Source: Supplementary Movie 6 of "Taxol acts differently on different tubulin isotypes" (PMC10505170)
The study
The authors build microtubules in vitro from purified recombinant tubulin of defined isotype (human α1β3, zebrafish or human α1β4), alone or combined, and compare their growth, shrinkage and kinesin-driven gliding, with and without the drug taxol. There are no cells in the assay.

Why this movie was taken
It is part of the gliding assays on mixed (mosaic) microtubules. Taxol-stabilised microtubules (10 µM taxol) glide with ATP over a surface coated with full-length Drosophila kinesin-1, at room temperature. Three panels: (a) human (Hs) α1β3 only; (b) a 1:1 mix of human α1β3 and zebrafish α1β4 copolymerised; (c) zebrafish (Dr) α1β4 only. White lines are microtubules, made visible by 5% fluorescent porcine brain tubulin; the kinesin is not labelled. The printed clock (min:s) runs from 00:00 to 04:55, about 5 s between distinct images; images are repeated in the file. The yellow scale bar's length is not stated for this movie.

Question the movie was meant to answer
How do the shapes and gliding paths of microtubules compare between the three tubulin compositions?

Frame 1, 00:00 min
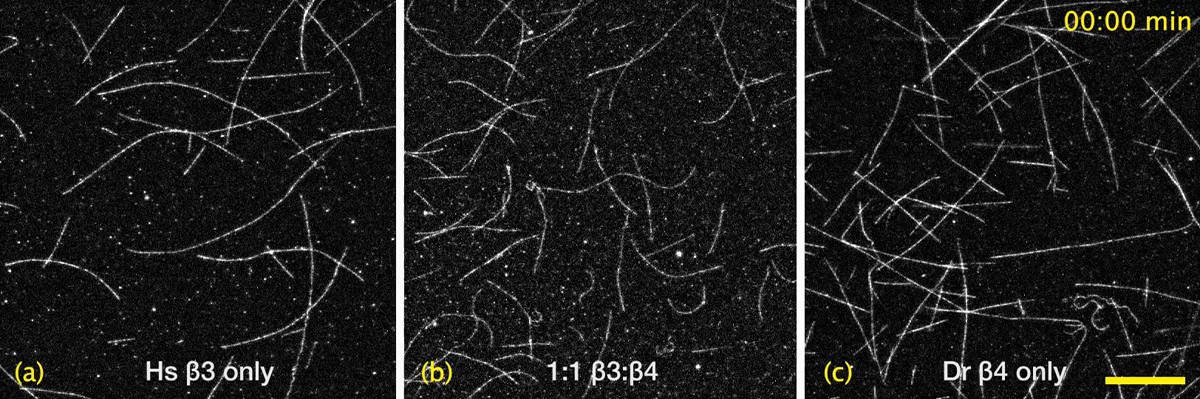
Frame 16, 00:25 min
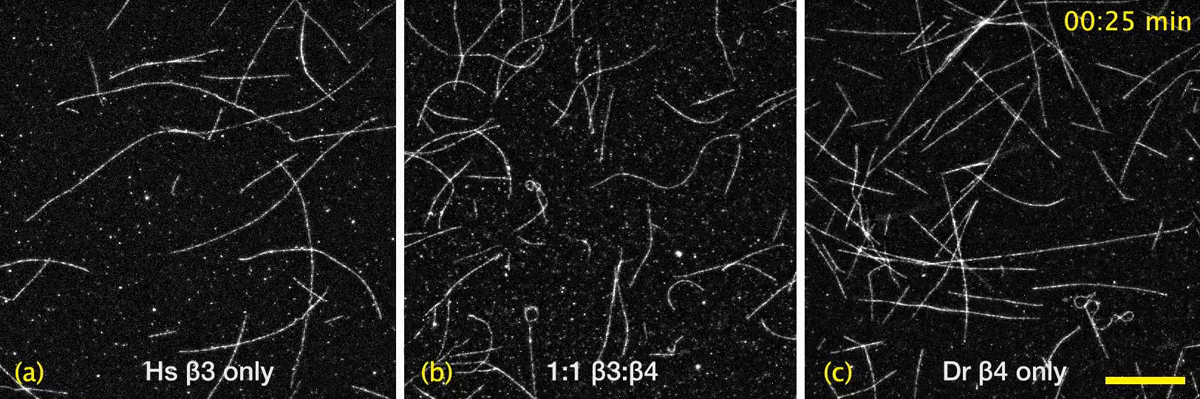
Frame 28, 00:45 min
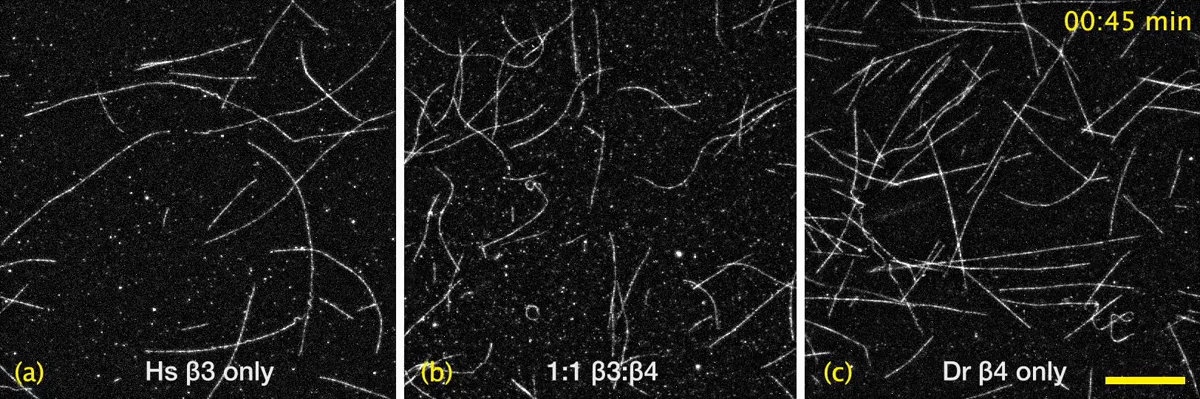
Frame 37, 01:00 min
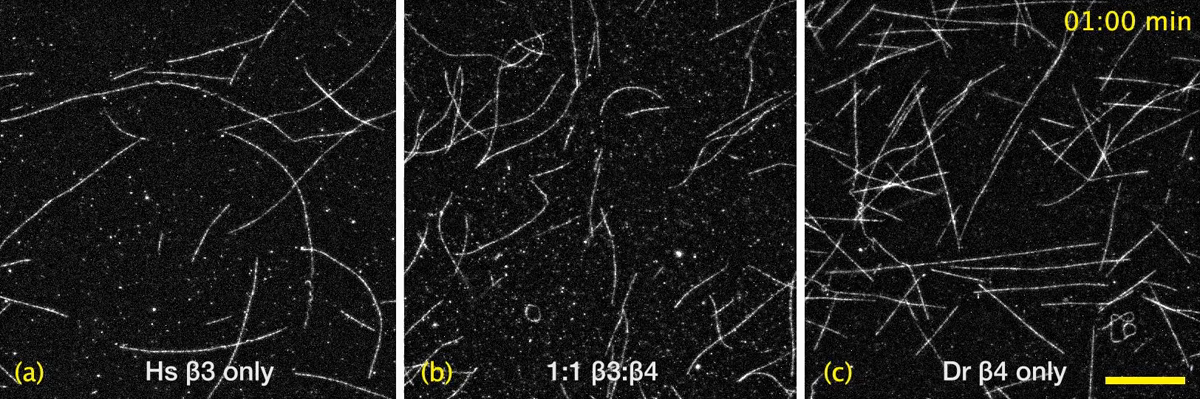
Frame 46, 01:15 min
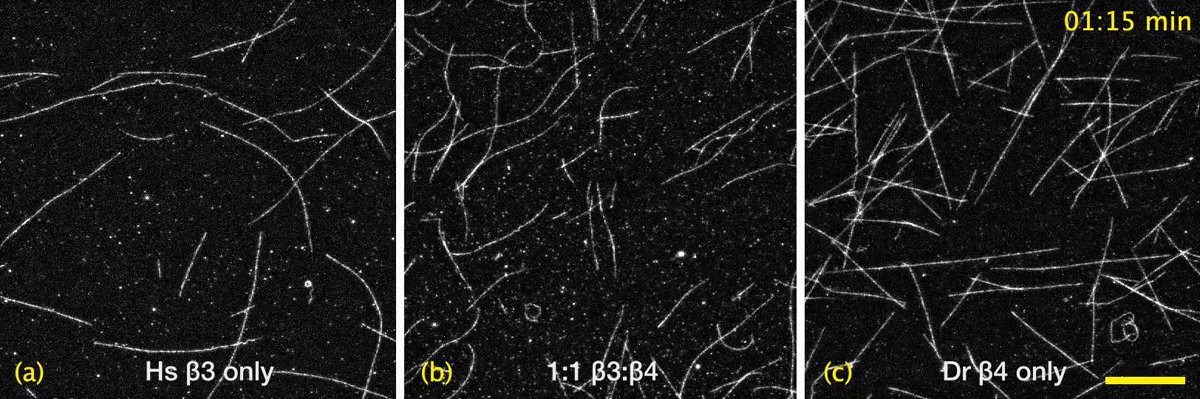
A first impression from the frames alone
Mosaic gliding speed and curvature seem to go together: the straight mosaics are the slow, α1β3-like ones. My notes record that mosaics spread in speed between the two pure populations. Filaments at α1β3-like speed are about as straight as pure α1β3, and those at intermediate speed are clearly more curved. If real, speed acts as a readout of each filament's isotype content, and bending comes from co-assembly itself, with surface and motors held constant within one panel. One possible cause is mismatch between neighbouring dimers in a taxol-bound mixed lattice. The alternative is that curvature and speed are both affected by filament length, motor number or tracking error on curved paths. Few independent filaments carry the trend.

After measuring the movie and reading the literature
Slowest mixed microtubules mostly straight, faster ones curve
In one recording of microtubules made from a 1:1 mix of two tubulin types, 8 of the 14 that glide as slowly as pure α1β3 ones are nearly straight, against 12 of 68 that glide at intermediate speed, but bending does not rise steadily with speed and the cause is untested.

The first reader proposed that, among mixed microtubules, slow ones are straight and intermediate ones curved, and that speed therefore reads out isotype content. The second part cannot be tested: the isotypes carry no separate labels, there is one mixing ratio, and no other movie shows mosaics.

I rebuilt the data filament by filament. The movie holds 60 distinct images 5 s apart. Contours were traced through crossings, speed was fitted from how each filament enters and leaves its own path, and repeat views were pooled. Synthetic filaments gave a speed error of 15 nm/s and no false link between speed and bending.

The first part is partly there. There is no steady relation (rho 0.16, p 0.11, 105 filaments), but there is a step. Of mosaics slower than 450 nm/s, 8 of 14 are nearly straight, against 12 of 68 at 450-600 nm/s and 31 of 50 pure α1β3. After paying for the choice of cut, the step has p between 0.0007 and 0.042 under seven inclusion rules.

Several results speak against a clean rule. Two of the 14 slow filaments are strongly bent. Mosaics at 450-480 nm/s, still within the α1β3 range, are already bent. Cuts at 431 or 518 show nothing, and the second half of the movie alone is not significant. Straightening again at high speed is not established. Pure α1β3 has a weak trend of the same sign and α1β4 one of the opposite sign, so some link without mixing is not excluded. A few slow tracks may still be pieces of one filament.

Ordinary causes explain it poorly: length has no effect, slow filaments are straighter than faster ones nearby (13 of 15 comparisons), and speed does not vary with bending inside a filament. Chance in one field remains a serious rival.

The cause is inference. A random 1:1 copolymer of tens of thousands of dimers should hardly vary in composition, so the speed spread needs non-random growth or a switch of the whole lattice. The authors suggest concerted switching of individual microtubules and say they cannot read local composition. Mixed slow and fast regions pushing against each other, as in their segmented filaments (Fig. 4b-e), could bend a filament.

The paper reports mosaic sinuosity (Fig. 4j) and mosaic speed (Fig. 5d) separately; I found the pairing neither there nor in eight searches. The decisive test is two-colour isotype labelling with speed and path curvature measured on the same filaments, at several ratios and in repeat fields.

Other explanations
1. Chance, or dependence on the cut, in one field: about 0.3. For: 14 slow filaments at most (four of them, at 377-415 nm/s, pass through the same region within ~15 images and could still be fragments of fewer filaments); 431 and 518 cuts fail. Against: threshold-corrected p 0.0007-0.042 over seven inclusion rules.
2. Tracking error on curved paths: under 0.05; synthetic test shows no bias.
3. Length: unlikely; speed-length rho -0.02, control changes nothing.
4. Surface patches, position, time: not a full account. Note the already weak rho falls to 0.08 when length, time, x and y are controlled, but the local comparison keeps slow-straight. Motor number per filament cannot be observed.
5. Bending directly changes speed: not supported; within-filament rho -0.04, p 0.57, 34 filaments.
6. A speed-curvature link unrelated to mixing: partly open. Median splits in pure panels show nothing (p 0.46, 0.52), but weak correlations exist: α1β3 positive, α1β4 negative. The pure panels span narrow speed ranges, so they are weak controls.
7. More tracer (brain tubulin) in curved filaments: brightness rises weakly with curvature (rho 0.26, p 0.007), not with speed (p 0.35); not excluded for curvature.
8. Protofilament-number or defect differences: untestable here.

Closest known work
Nearest, opened: PMC10505170 (the source). Same: mosaic sinuosity, wide mosaic speeds, possible concerted switching of single filaments. Left as new: only the pairing, that the slowest mosaics are mostly straight and the bending sits in the faster ones.
PMC8866476 (opened, passages): path persistence length linked to filament stiffness and kinesin anchoring, in simulation; no isotypes, no speed-curvature comparison among filaments in the passages read.
Listings only, not opened: PMC8713758 (stabilising agents, protofilament number and lattice defects), PMC11471893 (different lattice spacings among microtubules in cells), PMC4735607 (recombinant TUBB3 and kinesin). None shows mosaic curvature in its listing.
Eight searches gave no paper with the pairing; searches cover only titles and abstracts of open papers.

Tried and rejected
Monotonic speed-curvature trend: rejected. Two-ended contour tracking gave 37-40 mosaic filaments, rho 0.36 (p 0.027) then 0.26 (p 0.10) after stitching; many were lost at crossings, not relied on. First stitching routine gave no output. Speed fit without end offset overestimated speed (α1β3 472 nm/s) and was replaced. Looser merging of possible duplicate filaments was added as a check; the step survived. Length, tracking bias and direct effect of bending on speed rejected as main causes. Two-colour composition, mixing-ratio and repeat-field tests cannot be run with these movies.

